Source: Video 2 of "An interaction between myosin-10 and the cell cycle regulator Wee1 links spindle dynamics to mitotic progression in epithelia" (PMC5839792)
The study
The authors work on the epithelium of Xenopus laevis embryos at about stage 10 (early gastrula). They ask whether and how epithelial cells link the position and movement of the mitotic spindle to the timing of anaphase, testing the motor protein myosin-10, the kinase Wee1 and spindle motility.

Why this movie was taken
It belongs to the experiments in which dynein function is perturbed at the plasma membrane without manipulating Myo10 or Wee1. Embryos were injected with mRNA for dynamitin (Dctn2), a dynactin component, carrying a CAAX membrane-targeting motif; this construct is not fluorescent. Green is eGFP-alpha-tubulin (microtubules, spindle), red is mCherry-histone H2B (chromosomes), blue is mTagBFP-CAAX (plasma membrane, cell outlines). Single panel, live point-scanning confocal, 60x objective, 286 frames of 148 by 136 pixels. Frame interval and scale are not given for the movie, and the two frames checked show no printed clock or scale bar.

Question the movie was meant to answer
How does the spindle move and orient within the cell during mitosis, and when does anaphase begin, in cells expressing membrane-targeted dynamitin?

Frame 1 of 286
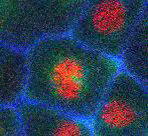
The cell in the middle of this gastrula epithelium has entered mitosis, probably prometaphase, while its neighbours are still in interphase. Its H2B-labelled chromatin has gathered into a bright, notched mass near the cell centre, unlike the rounder nuclei next door. Tubulin is concentrated around this mass and inside its notch, as expected if the nuclear envelope has broken down and microtubules are reaching the chromosomes. I cannot yet make out two clear poles or a metaphase plate, so the spindle axis is uncertain. A separate tubulin patch sits by one cell vertex, away from the chromosomes; its origin is unclear.

Normally the spindle captures and aligns chromosomes while its astral microtubules reach toward the cortex. There, in many animal cells, anchored dynein with its cofactor dynactin walks toward the minus ends and so pulls the poles, moving and rotating the spindle. Anaphase waits until the spindle checkpoint is satisfied and APC/C is active; the authors ask whether spindle position and motion also influence that timing.

Excess dynamitin breaks up dynactin, and the CAAX motif should concentrate this effect at the membrane, ideally sparing dynein at kinetochores and poles. The mTagBFP-CAAX outlines provide the reference for judging how far the spindle still moves and turns before the chromatids separate.

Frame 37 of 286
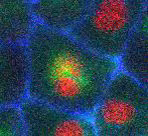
Microtubules are invading the chromosome mass, so this cell is in prometaphase with spindle assembly under way but unfinished. Tubulin spreads steadily from the notch: first it cuts between two chromatin lobes, then it mingles with the lobe farther along the cell, where H2B becomes dimmer and patchier. The other lobe remains compact, smooth-edged and nearly free of tubulin. Nuclear envelope breakdown was therefore probably less complete at the start than I suggested; this lobe may still be partly enclosed, or simply hold chromosomes not yet reached. Some of the H2B dimming could also be chromosomes leaving the optical section.

This separation is not anaphase: the lobes are unequal, and no aligned plate preceded them. Nor can a spindle axis, or an effect of dynamitin on it, be judged yet.

Meanwhile, one corner of the cell extends outward, perhaps through mitotic swelling or neighbour tension. The tubulin patch at the opposite vertex fades, so it is unlikely to be a stable pole.

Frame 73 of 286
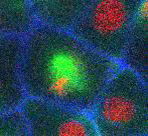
The spindle is now assembling rapidly, and microtubules have reached the last compact chromatin lobe. That lobe stays smooth-edged and nearly tubulin-free through about frame 55, then within a dozen frames turns ragged, shrinks and mixes with tubulin. This strengthens the idea that it was still partly enclosed by nuclear envelope and has only now been opened, although late capture of exposed chromosomes would look similar.

Over the same period, tubulin brightens where the first lobe was invaded and extends to join the dimmer patch beside the second lobe, forming one elongated body. Microtubule nucleation around chromatin and at the poles probably drives this growth. The dimmer end may be a second pole, slightly out of the section.

Little H2B remains in this plane, mainly along one flank, so most chromosomes probably lie above or below it. With no plate visible, this is still prometaphase; the axis is only provisional, and rotation cannot yet be scored. The cell's far side bows outward slightly, consistent with mitotic rounding.

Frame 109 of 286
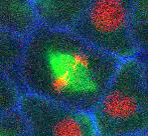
The cell has built a bipolar spindle and is gathering its chromosomes at the equator, so it is in late prometaphase, approaching metaphase. Through about frame 91 the tubulin body stays blunt; then its dimmer end sharpens and reaches toward the far cell wall, supporting my guess that it was a second pole, and by now both ends taper. Antiparallel sliding, in many cells by kinesin-5, probably helps lengthen the spindle, but tilting of the spindle into the section would look similar.

H2B appears on the opposite flank over the same period. With the earlier cluster and the strands reaching inward, it forms a broken line across the spindle, so these are the two sides of a forming plate rather than separating chromatids.

The tapering poles suggest that membrane-targeted dynamitin has left enough pole-focusing activity, which normally involves dynein. The axis can now serve as a baseline for rotation; part of its apparent change so far reflects assembly.

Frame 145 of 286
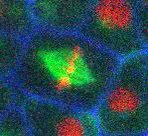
The cell has completed a metaphase-like plate, and its spindle is turning. By about frame 121 H2B spans the gap between the two flanks, and the chromosomes then condense into a narrower, still uneven line across the equator, confirming the earlier reading of a forming plate. Kinetochore attachments and chromosome-arm motors are probably centring the chromosomes. Some H2B still trails from one end, so alignment may be incomplete, and no chromatids have separated.

The plate and the pole-to-pole axis turn the same way by roughly 10–20°, mostly between frames 115 and 130, so this is more than chromosomes shifting within a fixed spindle. The cell is changing shape meanwhile, and its long axis swings about 10° in the same direction. The spindle therefore ends about as far from the long axis as it began, roughly 15°; whether it follows cell shape is unclear. It also shifts within the cell by about a tenth of its length, and its poles spread by about a tenth until frame 121, then partly draw back.

Membrane-targeted dynamitin has thus not abolished rotation here. Residual cortical dynein pulling, or actin- and Myo10-dependent forces, could drive it. Without a control, I cannot say whether the motion is reduced.

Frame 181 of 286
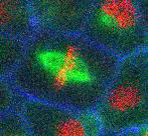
The cell is holding at metaphase while its spindle rocks rather than settling into one orientation. Pole axis and plate first turn together about 10° away from the cell's long axis by roughly frames 163–169, then swing back faster, ending close to their starting angle. The spindle centre shifts little, so this is mainly rotation. Such reversals suggest fluctuating, opposing forces on the astral microtubules, so residual cortical dynein or actin-linked forces remain possible. The turn in my last note was therefore not a one-way alignment.

The spindle also narrows as its H2B plate becomes more continuous, suggesting tighter microtubule bundling and better alignment, though tilt could contribute. A single plate remains: no anaphase yet, but checkpoint status cannot be seen.

A neighbouring cell is probably entering mitosis: tubulin brightens beside its nucleus, which becomes notched there, probably around a maturing centrosome. The resemblance to the central cell's first frame suggests that cell too began in late prophase.

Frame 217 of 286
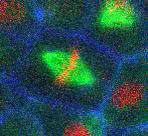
The spindle makes another rocking turn while the cell stays in metaphase. Pole axis and plate rotate together slowly, roughly 13–18° away from the cell's long axis by about frame 201, then swing most of the way back within about six frames and stay there, near their starting angle. The previous swing also went out slowly and came back fast. This repeated pattern about the same orientation suggests a restoring balance of forces on the astral microtubules, perhaps tension that builds and then releases, from residual cortical dynein, actin-linked pulling or pushing against the cortex. Control spindles in this epithelium also rotate in the plane throughout metaphase (PMC3332010), so membrane dynamitin has not stopped a normal kind of motility here.

The H2B plate ends narrower and straighter, with fewer chromosomes trailing at its edges, so alignment has probably improved. Spindle length is nearly unchanged and sister chromatids remain together: there is no anaphase.

The neighbouring cell has apparently broken down its nuclear envelope. Tubulin stays beside its notched nucleus until about frame 193, mixes throughout the chromatin by 199, then brightens strongly as H2B dims in this plane. Soluble tubulin probably enters first, followed by microtubule assembly among the chromosomes, placing this cell in prometaphase.

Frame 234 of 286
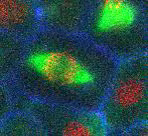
The central cell has entered anaphase: its sister chromatids have separated. The H2B plate is still a single band at frame 220, broadens through frames 223–225, and resolves into two bands by about frames 228–231, now separated by a clear gap. Unlike the uneven lobes seen early on, these bands come from an aligned plate, so APC/C has presumably triggered separase to cut cohesin. Some H2B still bridges one edge, probably trailing arms.

Just before separation becomes clear, the spindle turns about 10° toward the cell's long axis and shifts toward the wall facing its brighter pole, mostly by frame 225. Membrane dynamitin therefore prevents neither late movement nor anaphase, but order alone cannot show that motion triggered it.

Chromatids approach the poles as the spindle lengthens only by roughly a tenth, so kinetochore-fibre shortening (anaphase A) probably dominates. Tubulin thins between the bands and concentrates in the half-spindles.

The neighbour remains in prometaphase; its tubulin mass grows two corners, possibly emerging poles.

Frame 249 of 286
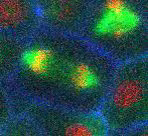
The central cell is drawing its sister chromatids apart by both routes at once. The H2B bands roughly double their separation, while the pole-to-pole distance grows steadily by about a fifth. Spindle elongation (anaphase B) therefore accounts for about half of this gain, a larger share than at the start of anaphase. The half-spindles also shorten, as expected if kinetochore fibres depolymerise. The last bridging H2B clears by about frame 241, so trailing arms have probably been resolved.

Faint tubulin remains between the bands, probably overlapping microtubules whose sliding helps push the poles apart. Residual cortical pulling could contribute, since elongation proceeds despite membrane dynamitin. The axis still tilts by about 6° until frame 239 and swings back, roughly half the size of the metaphase turns, so rotation is damping rather than already stopped. The membrane shows no cleavage furrow yet.

The neighbour advances to late prometaphase: its tubulin corners extend into two poles, and from about frame 244 H2B appears on the flank opposite the original cluster, much as the central cell looked at frame 109.

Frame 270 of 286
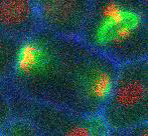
The central cell is finishing chromatid segregation and is in late anaphase, probably nearing telophase. Its H2B bands move apart steadily, increasing their separation by about three-quarters while the pole-to-pole distance gains roughly 30%. Spindle elongation thus supplies about two-thirds, and kinetochore-fibre shortening the rest: the bright polar half-spindles shrink to thin caps as chromatin nears both end walls. The brighter pole already lies close to its end wall, and the opposite chromatid set travels nearly twice as far, so elongation brings the midpoint of segregation back toward the cell centre and largely undoes the shift made at anaphase onset. The axis hardly rotates. Membrane dynamitin has not prevented full segregation, although residual cortical pulling and midzone sliding cannot be separated here.

From about frame 252, tubulin builds up as a diffuse halo on the inner side of the chromatids by the brighter pole; the other set keeps a fainter one, and the cell centre empties by about frame 264. Falling Cdk1 activity probably favours such aster-like regrowth, though midzone remnants could contribute. No cleavage furrow is clear in this plane.

The neighbour nears metaphase: its spindle narrows, turns about 15°, and H2B reaches inward from both flanks, but a complete plate is not yet visible.

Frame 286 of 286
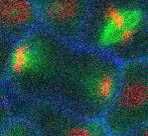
The central cell has nearly finished moving its chromosomes, is passing from late anaphase toward telophase, and is probably starting to cleave. The chromatid sets separate by only about another 15%, with the set by the brighter pole moving farther. Tubulin fades from the poleward side, exposing compact H2B bars near the end walls, while diffuse tubulin persists on their inner sides. Kinetochore fibres are probably disassembling. The chromatin remains compact, so nuclear reformation is not yet evident.

Midway between the sets, both side walls bend inward, the one shared with the dividing neighbour about twice as far. The cell narrows there by about 15% but not at the level of the chromatid sets, and a cell vertex near the equator is drawn in with the wall. Two-sided narrowing confined to the equator fits early furrowing, usually driven by RhoA and actomyosin. Pressure from the neighbour's rounding could add to one side but hardly explains the other, where no mitotic cell is seen. Cytokinesis is far from complete.

The neighbour remains in late prometaphase: its H2B flanks form a straighter line across a more tapered spindle, but a gap persists.

Overall, this cell rocked its spindle through metaphase, then segregated its chromosomes despite membrane dynamitin. Whether motion or anaphase timing changed requires controls.

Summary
An epithelial cell divides by building a microtubule spindle that captures and aligns chromosomes, while forces on astral microtubules position it. Anaphase normally follows checkpoint satisfaction and APC/C activation. Times are frame numbers because the interval is unknown.

The central cell begins in late prophase or early prometaphase, with tubulin in a notch of its chromatin (frame 1). Microtubules invade one lobe by 37 and the other by about 67. A bipolar spindle stands by 109, and a metaphase-like plate forms by 121–145 as the spindle turns 10–20°. The cell's long axis turns about as far, so the angle between them stays near 15°. The spindle then rocks roughly 10–18° away and back twice (145–217), slowly outward and quickly back. The plate starts to widen at about 223 and splits by 228–231. Kinetochore-fibre shortening leads at first; spindle elongation then supplies half (234–249) and about two-thirds (249–270) of the separation. From about 270 both side walls bend inward at the equator, probably an early furrow. One neighbour breaks down its nuclear envelope near 199 and reaches late prometaphase by 286.

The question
The movie answers this partly. In this cell the spindle stays fairly central but rocks at metaphase (145–217). From about 217 it turns some 10° toward the long axis and shifts by about an eighth of its length toward one wall, starting a few frames before the plate widens. Anaphase begins at about 223, roughly 80–100 frames after the plate formed. The axis swings less after that and is steady from about 250. Control spindles in this epithelium also rotate through metaphase and stop once anaphase has begun (PMC3332010), so membrane-targeted dynamitin abolishes neither spindle motility nor anaphase here. The invisible construct leaves its dose in this cell unknown. Without matched controls, a scale or a frame interval, I cannot say whether motion is reduced or anaphase delayed. The late movement preceding separation is one coincidence, not evidence of cause.

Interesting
1. Microtubules enter the chromatin from one notched side, leaving a smooth lobe nearly tubulin-free until about frame 55; the neighbour also starts with a one-sided notch. Envelope breakdown may begin beside a centrosome and spread. Moderately sure of the pattern, less of the cause: image a lamin or nuclear-pore marker with a centrosome marker in three dimensions.

2. The spindle jumps toward one wall at anaphase onset, then recentres: from 249 to 270 the chromatids on the far side travel nearly twice as far. The near pole may be stopped by its wall while the far pole is still pushed or pulled outward. Fairly sure of the motion, unsure of the cause. Brightness of the half-spindles is a poor guide, since the difference at 109 is gone by 145 and only weakly returns. Measure both poles volumetrically across many cells, and cut astral microtubules by laser.

3. From about 252, tubulin fades poleward and builds a diffuse halo on the inner side of the chromatids, more clearly by one pole. This could be microtubule regrowth as Cdk1 activity falls, or midzone remnants. Fairly sure of the location, unsure of the origin: track EB1 comets and PRC1, with and without Cdk1 inhibition.

